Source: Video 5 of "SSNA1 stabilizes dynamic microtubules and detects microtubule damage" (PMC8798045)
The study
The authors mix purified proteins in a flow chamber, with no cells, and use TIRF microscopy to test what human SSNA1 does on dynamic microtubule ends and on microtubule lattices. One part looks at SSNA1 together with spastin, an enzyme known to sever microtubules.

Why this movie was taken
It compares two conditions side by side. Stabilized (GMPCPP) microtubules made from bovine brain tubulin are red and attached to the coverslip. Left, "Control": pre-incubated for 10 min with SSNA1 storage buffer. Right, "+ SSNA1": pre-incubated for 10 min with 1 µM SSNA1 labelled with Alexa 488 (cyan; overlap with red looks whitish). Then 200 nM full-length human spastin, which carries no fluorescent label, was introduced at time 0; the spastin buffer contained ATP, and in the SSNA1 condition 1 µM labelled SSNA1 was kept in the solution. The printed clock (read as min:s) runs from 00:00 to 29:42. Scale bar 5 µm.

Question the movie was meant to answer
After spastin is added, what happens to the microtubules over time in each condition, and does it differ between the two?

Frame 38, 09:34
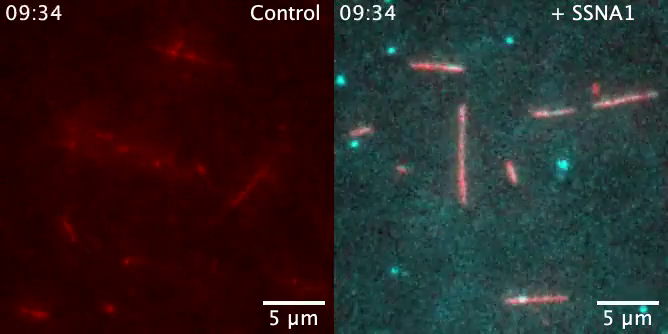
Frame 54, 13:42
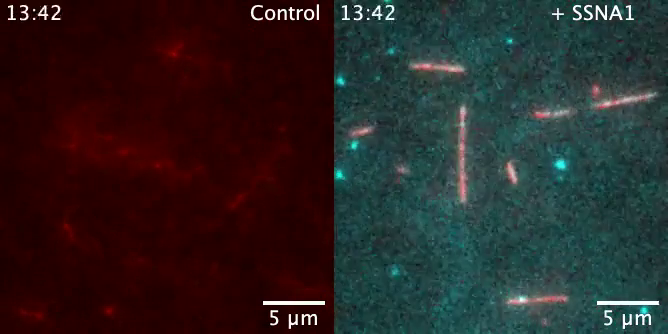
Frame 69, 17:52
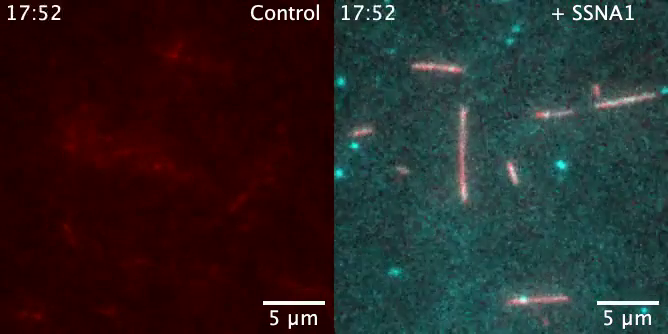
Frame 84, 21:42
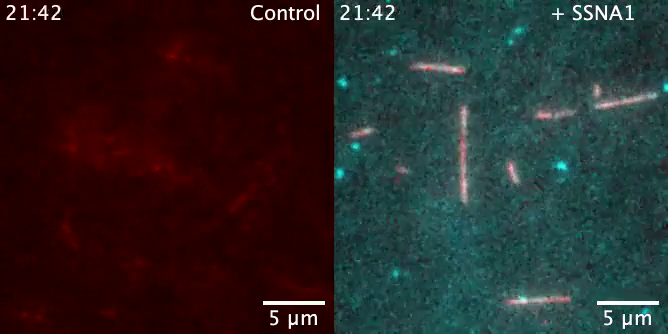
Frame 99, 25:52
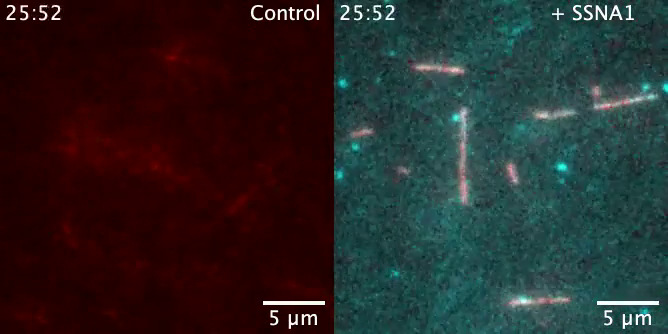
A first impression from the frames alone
A severed SSNA1-coated microtubule does not go on to disassemble. Frames: the coated microtubule splits by 06:22, and its gap is not clearly wider at 29:42. Over the same early minutes, cut control fragments waste to stubs. Inference: SSNA1 may protect in two separable ways, by making a cut rarer and by stopping tubulin removal from new ends. The 06:22 to about 09:30 window is the most informative, because control tubulin is still falling then. Later stability could reflect exhausted spastin or ATP.

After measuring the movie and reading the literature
Cut ends of SSNA1-coated microtubules stay put
When one SSNA1-coated microtubule broke despite protection from the cutting enzyme spastin, about 1.5 µm thinned and dropped out, the gap widened slightly for a few minutes and then stopped, but uncoated remnants showed no clear end retreat in that same window either, so the movie cannot tell whether the coat protects cut ends as a separate step.

The test this claim most needs, bare and coated ends cut at the same moment with fresh spastin, cannot be run on these movies. The closest substitute, the 06:22 to 09:30 window, did not support it: bare ends (14) and uncut coated ends (10) did not differ in retreat (p=0.46), although many bare remnants were by then too dim to place well. A no-spastin control is also missing.

The break is real: 1 of 6 measured coated microtubules. The paper says none was severed, yet its supplementary figure shows this one in two pieces at 10 min.

It was not a clean cut followed by rest. The stretch that vanished was the brightest part of the filament, lost about 40% of its red signal, and then disappeared between frames 24 and 26, leaving about 1.5 µm of gap. The brightness may mean overlapped filaments; that is inference. SSNA1 there was not unusually low beforehand and fell with tubulin. The gap widened from 18.4 to 21.4 px by frames 36-38, then its two ends showed no detectable slope from frame 40 onward. So the first reader was right about the long arrest and missed about 0.25 µm of early widening. The left stub kept dimming behind its still end, so a static end does not mean intact lattice.

SSNA1 does go with quiet ends while spastin is fresh. Over the first five minutes 12 of 14 bare outer ends moved inward by more than 1.5 px, against 0 of 10 uncut coated ends. These are original ends in two separate recordings, and bare retreat may include cuts close to a tip. One mechanism, slower tubulin extraction everywhere, explains rarer breaks and quieter ends together. Stabilised lattices are also slow to lose ends by themselves (established knowledge), and spent enzyme or ATP is not excluded.

Video 6 repeats the stable gap in 2 of 2 measured coated breaks, with a different spastin and Taxol lattices. It also cuts the other way: after its break, one of these filaments went on from 0.53 to 0.34 of its starting tubulin signal, and the other from 0.85 to 0.71. The two measured bare microtubules there were down to 0.19 or less by 03:00, before any coated gap opened, so the timing is unmatched again.

The nearest paper opened is CSPP1, which stabilises laser-cut ends of dynamic microtubules. What is left as new is three observed gaps in SSNA1-coated microtubules. Separate protection of cut ends stays untested.

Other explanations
(1) Separate protection of newly made ends, about 12%. For: early uncut coated ends are still while bare ends retreat; gaps stop widening. Against: the matched window shows no bare-coated difference (p=0.46), new ends do recede slightly, and early bare retreat may be cuts near tips.
(2) Spastin or ATP fading sets the arrest, about 18%. For: widening stops as control loss flattens. Against: the control runs out of polymer, so flattening proves nothing; Video 6 coated filaments keep losing signal, though bleaching is not excluded. Spastin is unlabelled in the main movie, so untestable there.
(3) A loose or overlapping piece detached, about 5% as the whole story. For: brightest segment, abrupt final loss. Against: graded thinning beforehand and later widening.
(4) Display artefact: rejected; gap present in all colour channels and in the published red and SSNA1 stills.

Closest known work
Nearest: PMC9948759 (CSPP1, passages opened). Newly made plus ends of fully laser-severed dynamic microtubules rarely depolymerise with CSPP1. Same idea of a MAP stabilising cut ends; differs in protein, dynamic lattice with soluble tubulin, laser rather than spastin. Left as new here: only three observed gaps in SSNA1-coated stabilised microtubules (1 main, 2 Video 6), without a matched bare cut.
PMC8798045 (source, passages opened): SSNA1 protection and slower shrinkage of dynamic microtubules; no cut-end analysis found.
PMC6618852 (katanin, passages opened): end loss distinguished from severing by kymograph; no SSNA1.
PMC13128492 (tau envelopes, passages opened): protection against katanin and spastin; no cut-end test in passages read.
PMC12350680 (SSNA-1 structure, passages opened): no spastin severing assay in passages returned.

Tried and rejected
Drift, duplicate frames or a single-channel display fault as the cause of the gap. A local lack of SSNA1 before the break: not supported; green signal at the 72nd percentile along the filament, green/red ratio at the 32nd, green falling with red. A field jerk triggering both Video 6 breaks in one frame: field shift across frames 64-66 was only 0.25 px, so not supported. Comparing absolute brightness between panels: rejected (separate displays, saturated control pixels). Bare-end positions after frame 38: rejected as haze (6 inward, 6 outward, 2 unmeasurable of 14). My first scale reading (124 px) counted both panels' bars and is corrected to 62 px.

